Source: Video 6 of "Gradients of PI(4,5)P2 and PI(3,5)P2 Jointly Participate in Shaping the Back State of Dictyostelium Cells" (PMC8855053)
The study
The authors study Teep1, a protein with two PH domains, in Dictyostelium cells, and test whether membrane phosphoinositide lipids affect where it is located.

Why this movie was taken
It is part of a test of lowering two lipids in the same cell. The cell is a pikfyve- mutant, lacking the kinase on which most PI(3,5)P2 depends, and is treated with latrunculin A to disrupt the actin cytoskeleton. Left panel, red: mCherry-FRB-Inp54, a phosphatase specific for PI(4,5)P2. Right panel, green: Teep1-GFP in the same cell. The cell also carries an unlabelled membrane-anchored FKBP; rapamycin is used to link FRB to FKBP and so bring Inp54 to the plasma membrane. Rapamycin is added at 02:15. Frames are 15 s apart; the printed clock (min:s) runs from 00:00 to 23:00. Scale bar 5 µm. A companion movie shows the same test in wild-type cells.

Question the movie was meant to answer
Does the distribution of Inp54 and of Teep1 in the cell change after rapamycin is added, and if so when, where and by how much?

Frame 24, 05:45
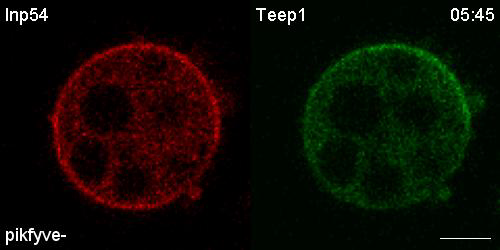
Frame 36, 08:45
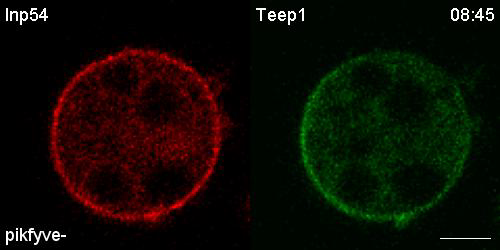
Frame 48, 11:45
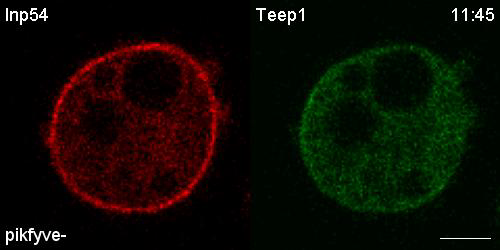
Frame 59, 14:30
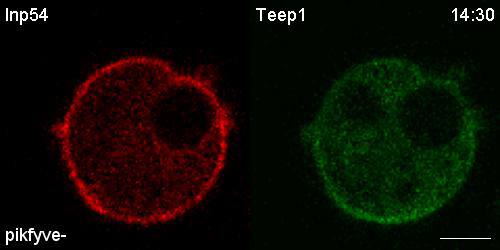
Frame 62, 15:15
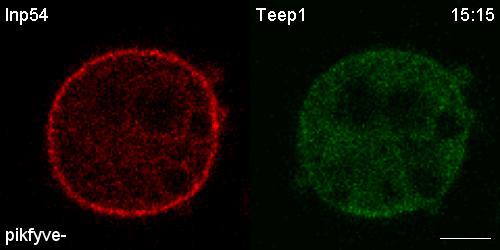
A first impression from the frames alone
Teep1 binding travels round the membrane in recurring arcs after Inp54 recruitment, in a latrunculin-treated cell. Seen: instead of fading once, the Teep1 rim becomes a partial arc. It passes over the top to the far flank (06:30-08:30), along the bottom and up the lobed side (09:45-11:00), fades (11:45), and re-forms on the far flank (13:00), then along the bottom and lobed side (13:45-14:15). The background does not predict a moving pattern. Known: in latrunculin-treated Dictyostelium, PTEN crescents circulate opposite PIP3 (PMC3199247, PMC6203803). Inference: Teep1 follows a PTEN-like back state of this excitable lipid system, and lowering PI(4,5)P2 with PIKfyve absent has unmasked or tuned the waves. No lipid reporter or rapamycin-free control shows this.

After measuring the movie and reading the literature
Teep1 leaves the membrane in shifting arcs
In one actin-poisoned amoeba, after a lipid-removing enzyme is brought to the membrane, the protein Teep1 does not simply fade from the cell edge but keeps returning as broad arcs that shift around it, with no fixed direction, for about twenty minutes.

Teep1 marks the rear of Dictyostelium cells and binds PI(4,5)P2 and PI(3,5)P2. The movie asks whether it leaves the membrane when both are lowered. No lipid reporter and no rapamycin-only or dead-enzyme control exists, and there is one such cell, so everything about cause is untested.

What is seen, in 1 of 1 cells: mean rim/cytosol falls from about 4 to 1.4-1.9 in the last minutes, but unevenly. A bright Teep1 arc lies at the lobed side and top at 05:45, the far flank by 07:15-08:45, and, through the bottom, the lobed side at 09:45-11:00. It fades at 11:30 and returns on the far flank, then the bottom, at 12:00-14:30. Arcs recur to 22:30, with peaks 3-4 times cytosol until 17:00. So the reader's sequence of positions is right.

Three corrections. Travel as such is not proven: across all windows the largest net rotation is no more than a randomly drifting patch would give (scan-corrected p = 0.19), and later arcs go the other way. Patches are not new after rapamycin: brief losses occur at 01:30, 01:45 and 02:15. They last longer afterwards: 1.1 frames before, 2.3-3.6 in later blocks.

Inp54 on the same rim is much more even (p90/p10 1.31 against 2.44), and the arcs survive division by it. Some shared variation exists (profile correlation about 0.4), so focus or tilt contributes but does not create the arcs. Shape does not predict Teep1. The 1 wild-type companion has one loss before Inp54 arrives, then a near-uniform rim: Inp54 alone was not enough there, but one cell each cannot assign this to genotype.

The best explanation is inferred: front-state patches of the Ras/PIP3 network push off back proteins without actin. PTEN crescents in latrunculin do this with a 5.8 min period, Inp54 enlarges PIP3-reporter waves in latrunculin, and Teep1 forms a crescent opposite PHcrac in a gradient.

The source gives whole-rim ratios and calls binding nearly abolished. Its Fig 4F '+ rapamycin' image matches by eye the last frame, with the weakest rim; 75 s earlier an arc of 2.8 times cytosol is present. What is left as new is modest: Teep1 joins a known pattern, and its loss in this cell is intermittent and local. The deciding test is Teep1 with a PIP3 or Ras reporter, active and dead Inp54, many cells, with and without PI3K inhibition.

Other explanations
1) Drifting or flickering patches without propagation. For: scan-corrected p = 0.19, reversals, permutation test negative. Against: first arc is smooth, 93% of steps one way. 0.4. 2) Spontaneous LatA patches, or ones triggered by adding liquid, independent of Inp54. For: losses at f7-10 before recruitment; the WT loss at 02:45-04:15 precedes Inp54 arrival. Against: WT then stays uniform; loss lasts longer here after rapamycin. 0.4, overlapping with rival 1. 3) Focus, tilt or section plane. For: Teep1 and Inp54 angular profiles correlate at 0.39-0.43, mean rim levels co-vary (r 0.60), and Inp54 has a lower-right dip in f22-30 that moves in the same sense. Against: the pattern survives the ratio (CV 0.28) and Inp54 is continuous at f42-44. It adds to the signal but does not make it: 0.05. 4) Uneven Inp54 removing Teep1. Against: correlation positive, Inp54 near uniform. 0.03. 5) Shape change driving loss. Against: |r| <= 0.07 at all lags. 0.03. 6) pikfyve loss alone: untested.

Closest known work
Nearest: PMC3199247 (opened): GFP-PTEN crescents circulate in 2 uM LatA with 5.8 min period and turn into alternation. Same: a back protein as moving crescents without actin waves, similar time scale. Differs: PTEN, no lipid phosphatase recruitment. PMC6413885 (opened): Inp54 recruitment expands PHcrac waves also in LatA. Same: perturbation and drug. Differs: front reporter, giant cells, basal surface. PMC6203803 (opened): exclusive PIP3/PTEN waves in LatA + caffeine, 95 s period, faster and regular. PMC6432713 (opened): Ras-driven waves in LatA + caffeine. PMC10933043 (opened): review; without caffeine, patches arise transiently at random places in LatA, like the brief losses here. PMC8855053 (source, opened): Teep1 crescent in a gradient, not waves. Miao 2017 was not opened. Left as new: Teep1 showing this pattern, in a pikfyve- cell with Inp54 recruited, while the paper treats binding as abolished.

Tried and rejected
First segmentation broke at vacuoles; convex hull swallowed the lobes and gave a false gap; replaced by a rim trace. Constant rotation: rejected, reverses. Sustained travel as a statistical claim: dropped after the scan-corrected test. Strict period: not supported. 'Unmasked' waves: dropped, losses precede rapamycin. Shape and Inp54 unevenness as drivers: rejected. Searches found no other Teep1 paper and no PI(3,5)P2 wave paper in Dictyostelium.

